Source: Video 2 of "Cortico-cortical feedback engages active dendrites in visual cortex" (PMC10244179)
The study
The authors use two-photon calcium imaging and two-photon optogenetic stimulation in mice to study feedback from a higher visual area (LM) to primary visual cortex (V1), and how layer 5 pyramidal neurons in V1 integrate inputs in their apical dendrites.

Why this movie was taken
It is part of the ultrasparse dendritic imaging, in which very few layer 5 neurons of Tlx3-cre mice express the calcium sensor GCaMP6s (grey, brighter when calcium rises), so that a thin distal dendrite can be seen with little contamination from other cells. It shows one dendritic branch of a V1 layer 5 pyramidal neuron, the same branch as in Supplementary Video 1. The printed word "proximal" marks the end closer to the cell body. Single panel. Gratings were shown to the mouse in these experiments (stated for Video 1, probably also here). Video 1 was downsampled fourfold in time from 26 Hz; it is not stated whether this applies here. No clock or scale bar is seen in the first and last frames.

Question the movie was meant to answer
Does the calcium signal in this branch change during the recording, and if so, when and along which parts of it?

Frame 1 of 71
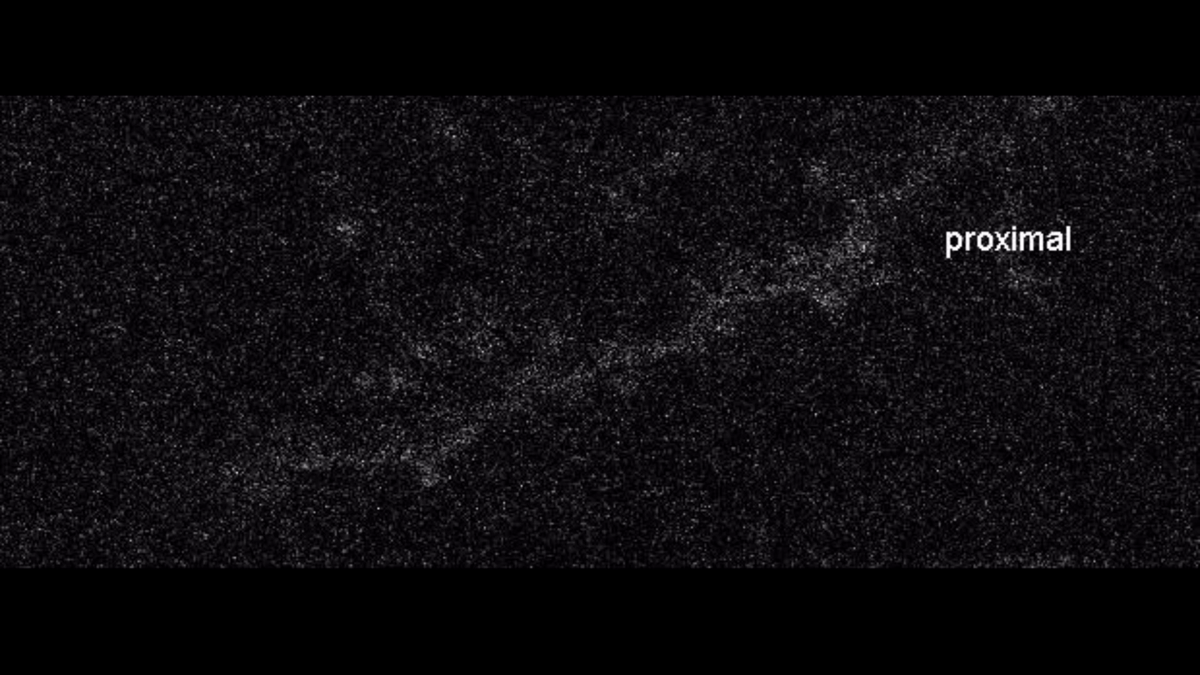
This thin branch belongs to the apical tree of a layer 5 pyramidal neuron in V1, where, as known from other work, distal dendrites receive feedback from higher areas such as LM, while feedforward and local inputs weigh more heavily nearer the soma. Glutamate released onto its spines opens AMPA and NMDA receptors. If enough neighbouring inputs coincide, NMDA receptors and voltage-gated calcium channels can sustain a local dendritic spike; alternatively, somatic action potentials can travel back and load the branch with calcium from the proximal end. GCaMP6s reports either source, but its slow kinetics blur fast events, so the extent of a rise along the branch is a better clue than its onset. The recording asks whether calcium rises here, and whether it fills the whole branch or only part of it.

At this moment the dendrite is probably near rest: GCaMP6s is just bright enough to trace the branch above photon noise, with no segment standing out strongly. The somewhat brighter patches toward the proximal end, and small side bumps that may be spines, could reflect thicker dendrite or more sensor rather than more calcium. One frame cannot separate these, so it serves as a provisional baseline.

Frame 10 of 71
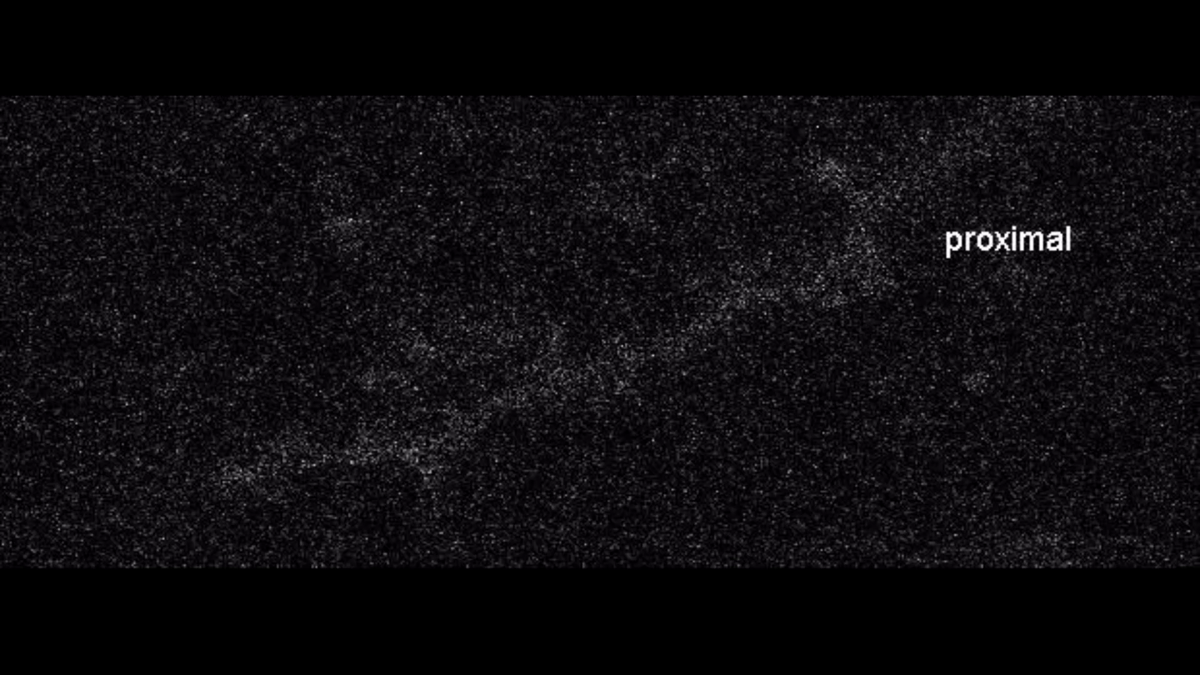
A small head beside the proximal branch probably takes up calcium on its own, while the shaft does not follow. GCaMP6s there climbs from about frame 3, reaches roughly two and a half times its frame 1 level in frames 5 to 7, and drops to about half of that peak by frames 9 and 10. A faint thin neck curves from it toward the shaft in frames 4 to 6, so it is probably a spine of this dendrite. Glutamate opening its NMDA receptors is then the likely source, with the narrow neck and calcium pumps keeping the rise from spreading. The proximal shaft stays level or slips slightly through frame 6 while the head brightens, which a general change of focus would not produce, although the head alone could still have moved into better focus.

No branch-wide rise appears, which argues against a large dendritic spike or a strong backpropagating burst. The proximal shaft dims in frames 7 to 9 and partly recovers by frame 10. Calcium clearance would not reverse like that, so the dip is probably movement in depth, and it may also have hastened the apparent fall in the head.

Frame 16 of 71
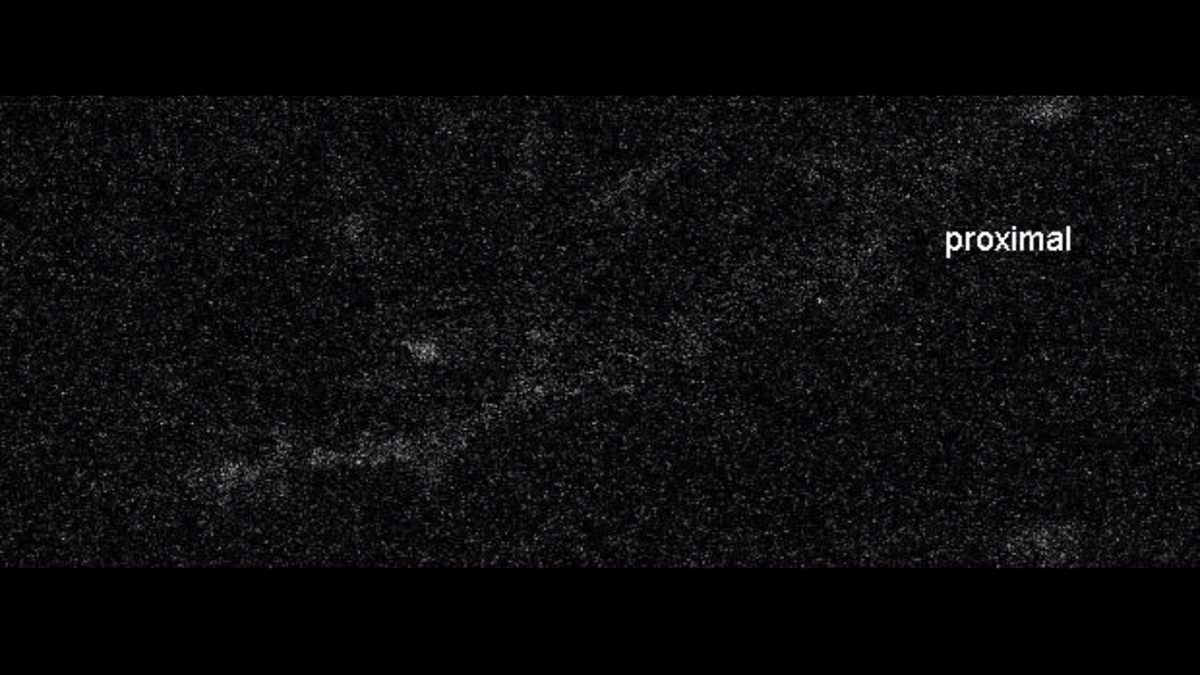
The branch shows no convincing calcium event here; the likeliest change is that brain tissue moved slightly in depth. The proximal shaft and its side protrusion hold through frame 13, then blur and fade over frames 14 to 16, while the distal shaft stays about as bright as before. Calcium extrusion by pumps and exchangers could dim the proximal dendrite, but it would not explain why a separate thin process and patches away from the branch become clearer over the same frames. A tilted dendrite slipping partly out of the focal plane explains both.

A compact spot beside the distal shaft brightens from about frame 14. It could be a spine or bouton taking up calcium, but it could equally be coming into focus, and no visible neck ties it to this dendrite. The neighbouring shaft does not rise with it, so nothing suggests a regenerative dendritic spike.

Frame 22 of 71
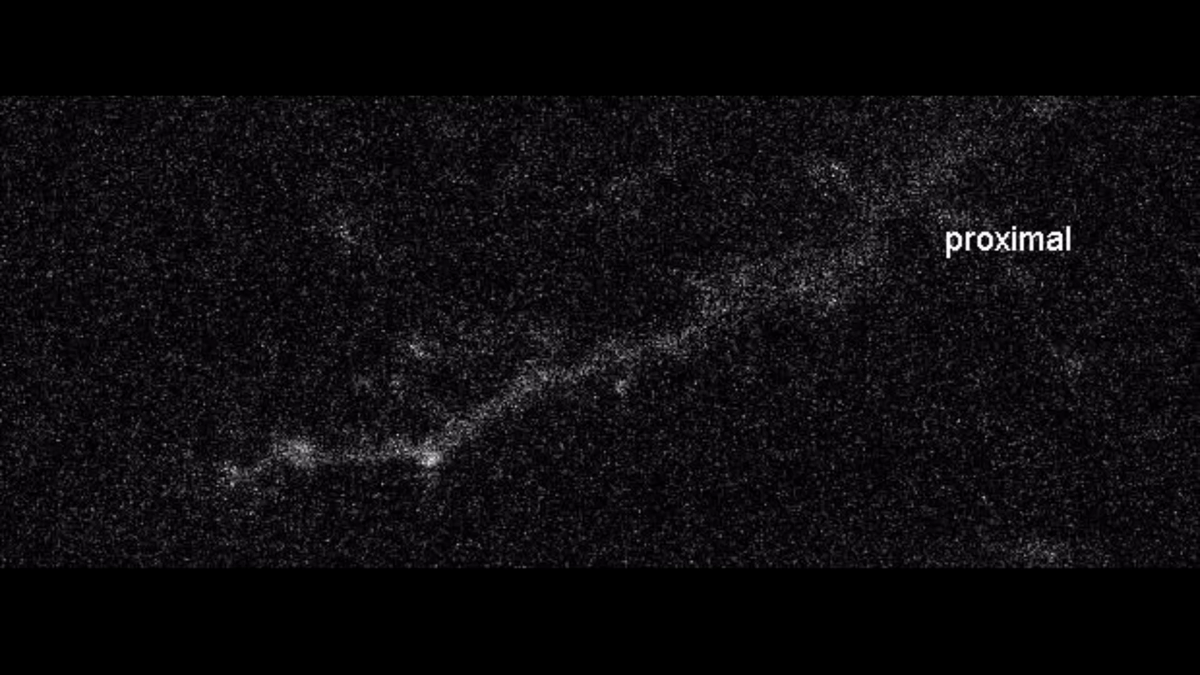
The dendrite is taking in calcium, first at the bend and the more distal swelling. At frame 21 GCaMP6s there about doubles, to more than at any earlier frame, while the mid-shaft and proximal shaft have barely changed from their faint state in frames 17 to 20. By frame 22 the bend and swelling are at about three to four times that state, and the rest of the shaft at about twice or a little less. The bend stayed visible and steady through the earlier changes of focus, so refocusing alone is a poor explanation for its rise.

This order fits clustered spine input opening NMDA receptors near the bend and starting a local spike that then spreads. It does not prove it, because a backpropagating spike could load a segment rich in calcium channels or small in volume faster than its neighbours. The proximal shaft is also harder to time: it had slipped out of focus and has only returned to about its frame 1 brightness, so refocusing and calcium are mixed there.

The compact spot beside the distal shaft does not rise with the bend and weakens by frame 22, giving no sign that it drove the branch.

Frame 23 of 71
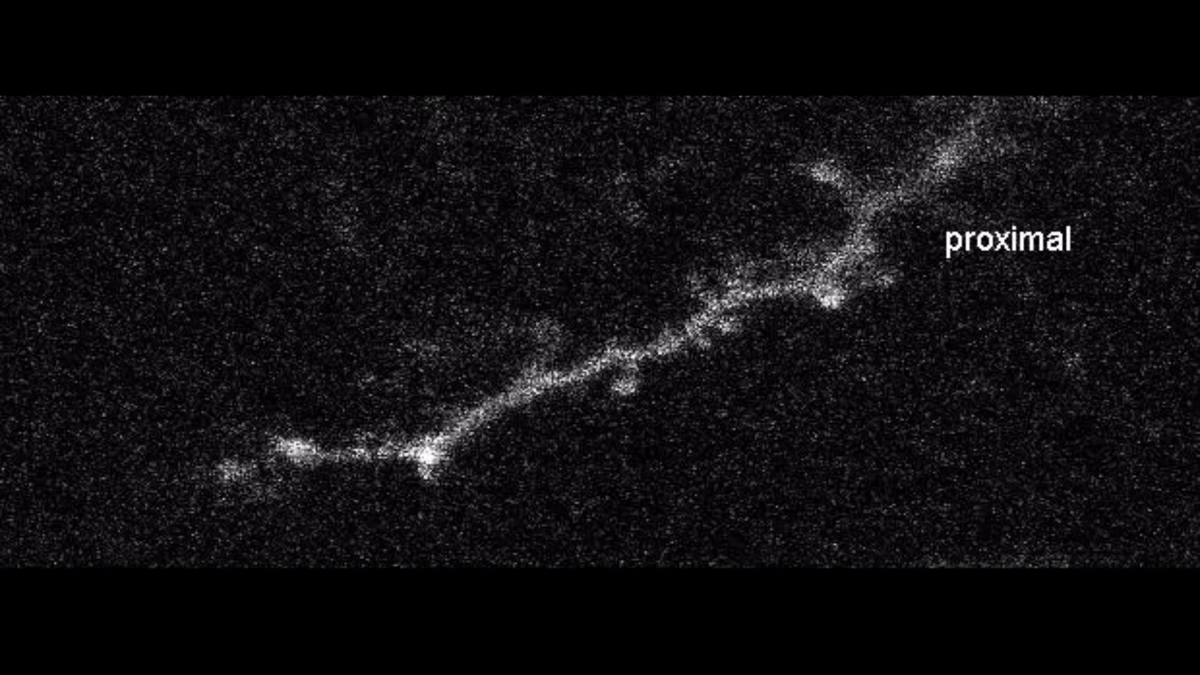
The dendrite now carries a large calcium rise along its whole visible length. Within one frame GCaMP6s brightens everywhere: the bend and distal swelling reach about five to six times their early level, the mid-shaft about four times, and the proximal shaft and the tip about three times. Several spine-like protrusions become clear, one below the mid-shaft with a visible neck. Refocusing adds to the proximal gain, where focus had been poorest, but the distal shaft had stayed in focus and rises as strongly, so focus cannot be the main cause.

Shaft and spines brighten together, which fits voltage-gated calcium channels opening during a dendritic spike or a backpropagating burst better than input confined to one spine. The tip and proximal shaft are still below the bend and swelling, which also led in frames 21 and 22. That order leans toward a start in the distal part of this branch, but uneven focus and different calcium channel density could produce it too.

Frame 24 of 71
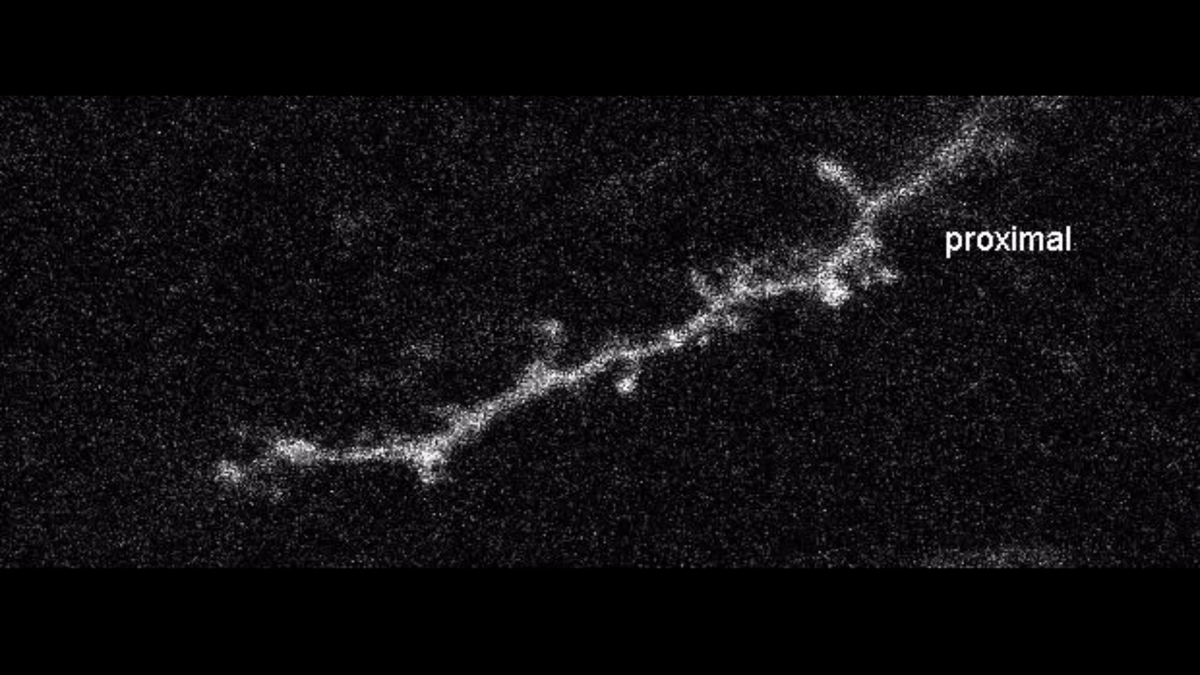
The dendrite holds raised calcium along its whole visible length, and the event is now at its height, about four times the early level overall. GCaMP6s still gains in the thin shaft between the bend and the distal swelling, in the tip, the mid-shaft and the proximal shaft, while the swelling levels off and the bend already falls slightly. The branch evens out, as expected if voltage-gated calcium channels have opened throughout it during a dendritic spike that spread or a backpropagating burst. In awake mouse V1, most layer 5 tuft transients were shared across the tuft, and in slices backpropagating spikes filled distal dendrites only when somatic firing was fast [PMC6974354], so the source cannot be read from one branch.

Spines on both sides of the shaft become distinct, and the long protrusion near the proximal end clearly joins the shaft, so the head that brightened alone around frames 5 to 7 belongs to this dendrite. Spine heads and shaft brighten together, so no single input is singled out. Another faint process appearing at the field's edge suggests focus is still shifting, which leaves the exact size of the rise uncertain.

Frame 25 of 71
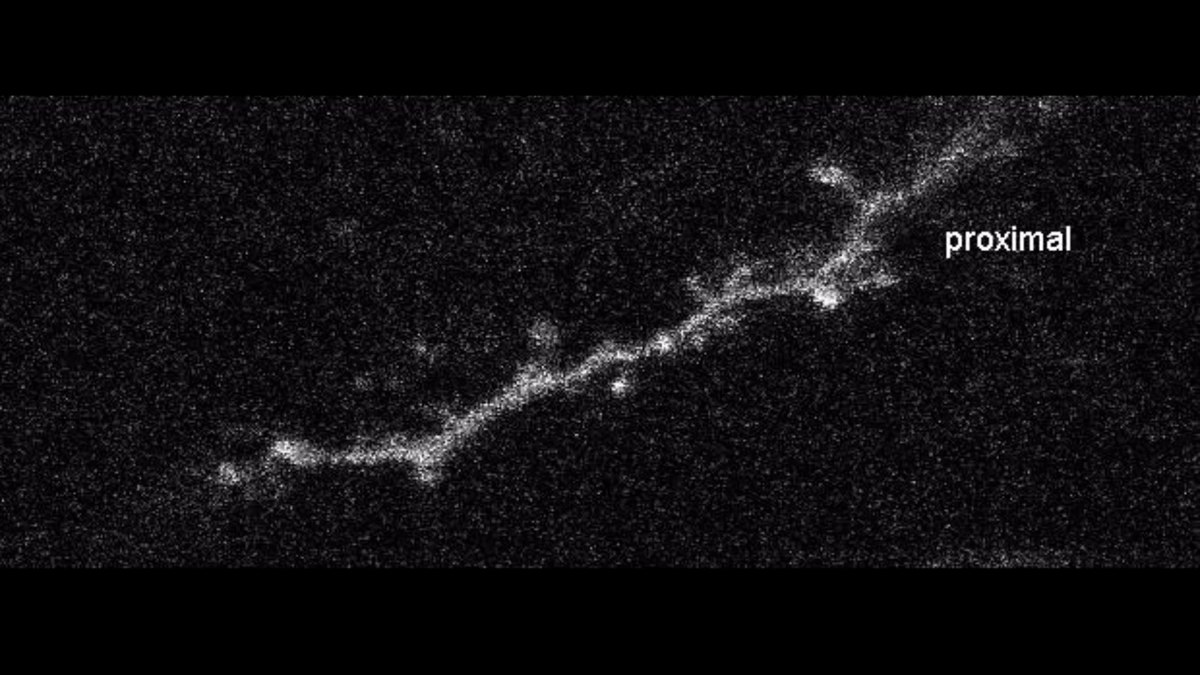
The dendrite still holds raised calcium, but the rise has stopped and a slight fall has begun. GCaMP6s is about 6% lower over the branch as a whole, with the bend and the proximal turn falling most and the distal swelling and the proximal shaft beyond the turn nearly level. Calcium entry has probably slowed, while clearance and the sensor's slow unbinding keep the signal close to its peak. One frame cannot by itself separate early decay from frame-to-frame variation.

The proximal shaft beyond the turn does not retreat: it keeps its brightness and stays narrow. There is therefore no sign that the event withdraws from the soma side first.

The spine heads below the mid-shaft and at the proximal turn remain among the brightest points, but both dip by 10 to 15%, much as the neighbouring shaft does. They share the dendrite's event, and separate synaptic input is not needed to explain them.

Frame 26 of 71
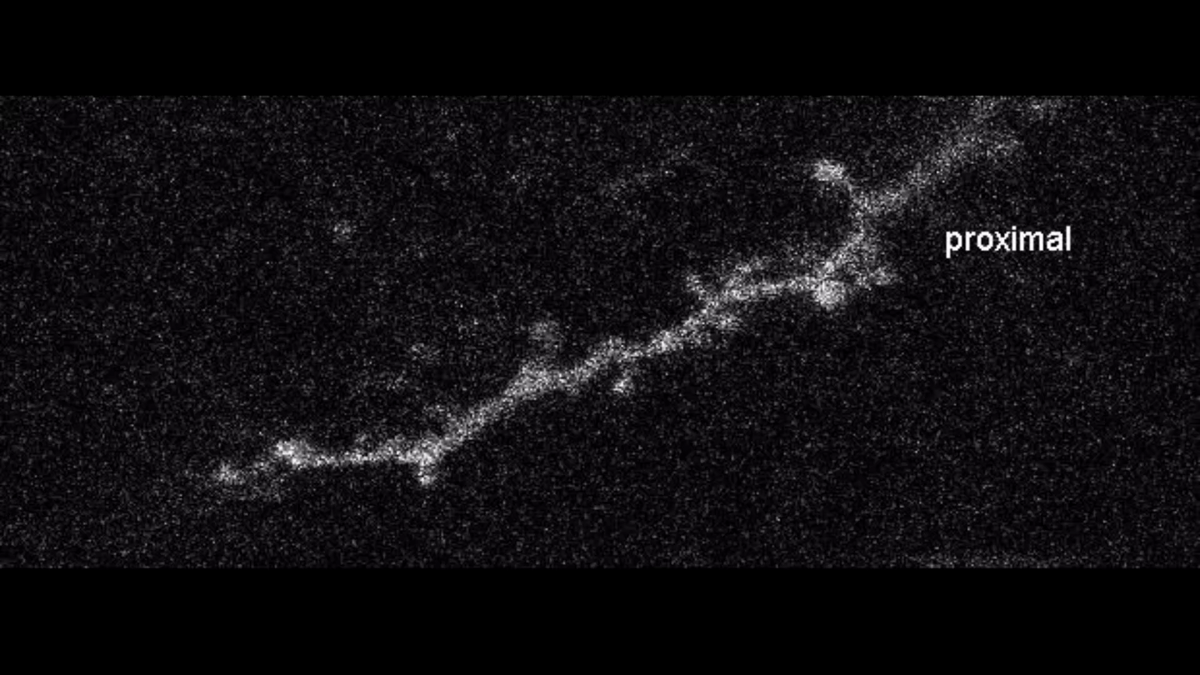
The dendrite is probably beginning to clear calcium, though its signal remains about three and a half times the early level. Over the two frames since the peak, GCaMP6s has lost about an eighth of its brightness overall. The bend, which peaked first, has lost more than a quarter, while the distal swelling has hardly fallen. That fits pumps and exchangers at work behind a sensor that, in other work, takes from several hundred milliseconds to over a second to decay.

The spine heads change shape more than amount. The one below the mid-shaft weakens somewhat more than its neighbouring shaft, the head of the long proximal protrusion becomes rounder and more distinct, and the head at the proximal turn spreads out. Separate synaptic inputs could do this, but a faint process and a spot away from the branch also become clearer, so the focal plane is probably still moving through spines at different depths.

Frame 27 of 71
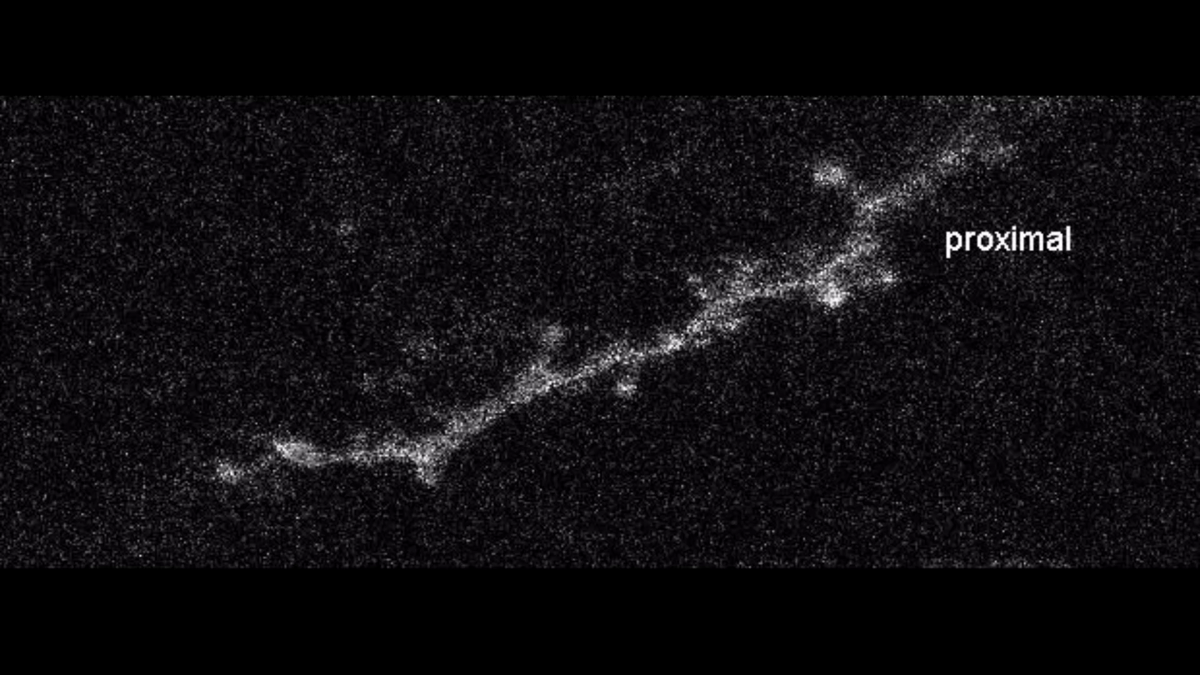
The dendrite is clearing calcium, with its signal now about a fifth below the frame 24 peak and still far above the faint state of frame 20. GCaMP6s has fallen in each of the last three frames and now also dips at the distal swelling and tightly along the bend and mid-shaft. A widespread, steady fall is what pumps and exchangers would produce once voltage-gated channels have closed, with the sensor's slow unbinding stretching it out. The bend has lost most, close to 40% since frame 23, whereas the proximal shaft has barely changed since frame 26. Clearance may therefore be faster distally, although focus at the proximal end is not steady.

The spine heads largely keep their brightness. The one at the proximal turn tightens into a compact bright spot without gaining much signal, and the long proximal protrusion loses its clear neck. These look like changes in the depth being imaged rather than fresh synaptic calcium entry, as does the fading of the separate faint process.

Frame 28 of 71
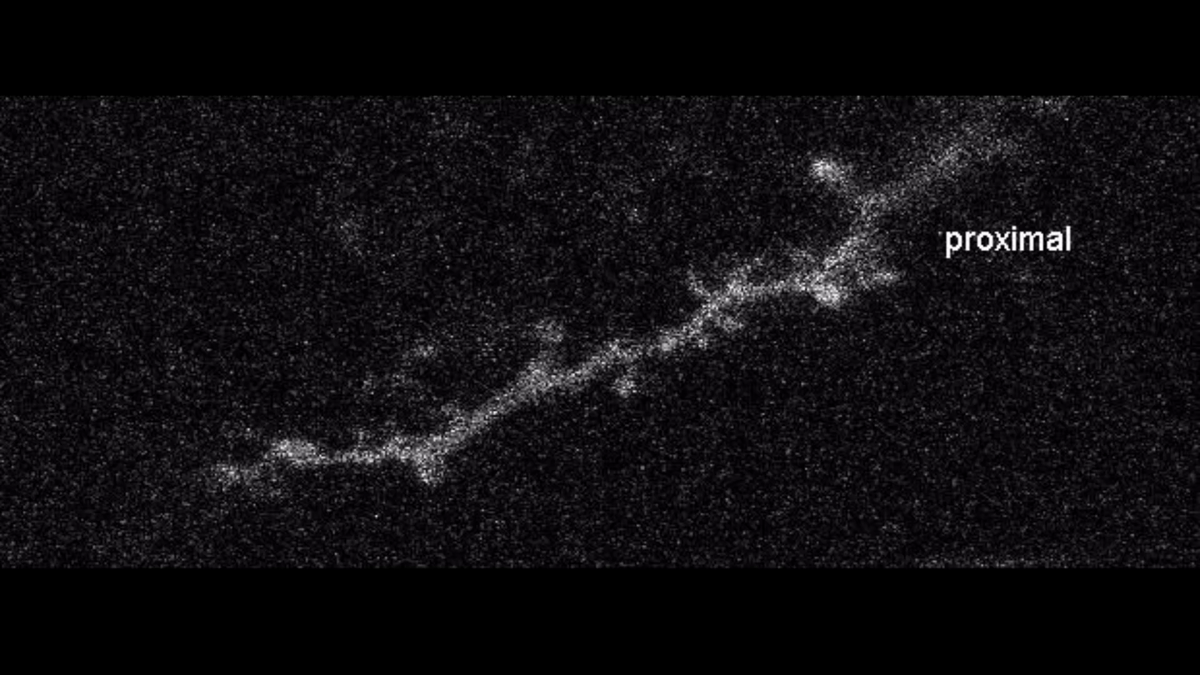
The dendrite keeps clearing calcium, with its signal now about a quarter below the peak after four successive falls. GCaMP6s drops a little further at the swelling, tip, bend and mid-shaft, and more in the proximal shaft beyond the turn. Pumps and exchangers working along the whole branch would lower it this gradually. The proximal shaft and the tip also blur, and faint patches return beside the distal branch, so movement in depth probably exaggerates the drop there. It does not explain the steady trend in the shaft that stays sharp. There is no renewed branch-wide rise to suggest another dendritic spike or backpropagating burst.

Between the mid-shaft and the proximal turn, thin side protrusions now run more continuously into the shaft, so they are probably spines of this dendrite. The head at the proximal turn loses its compact brightness and broadens, falling with the shaft rather than against it.

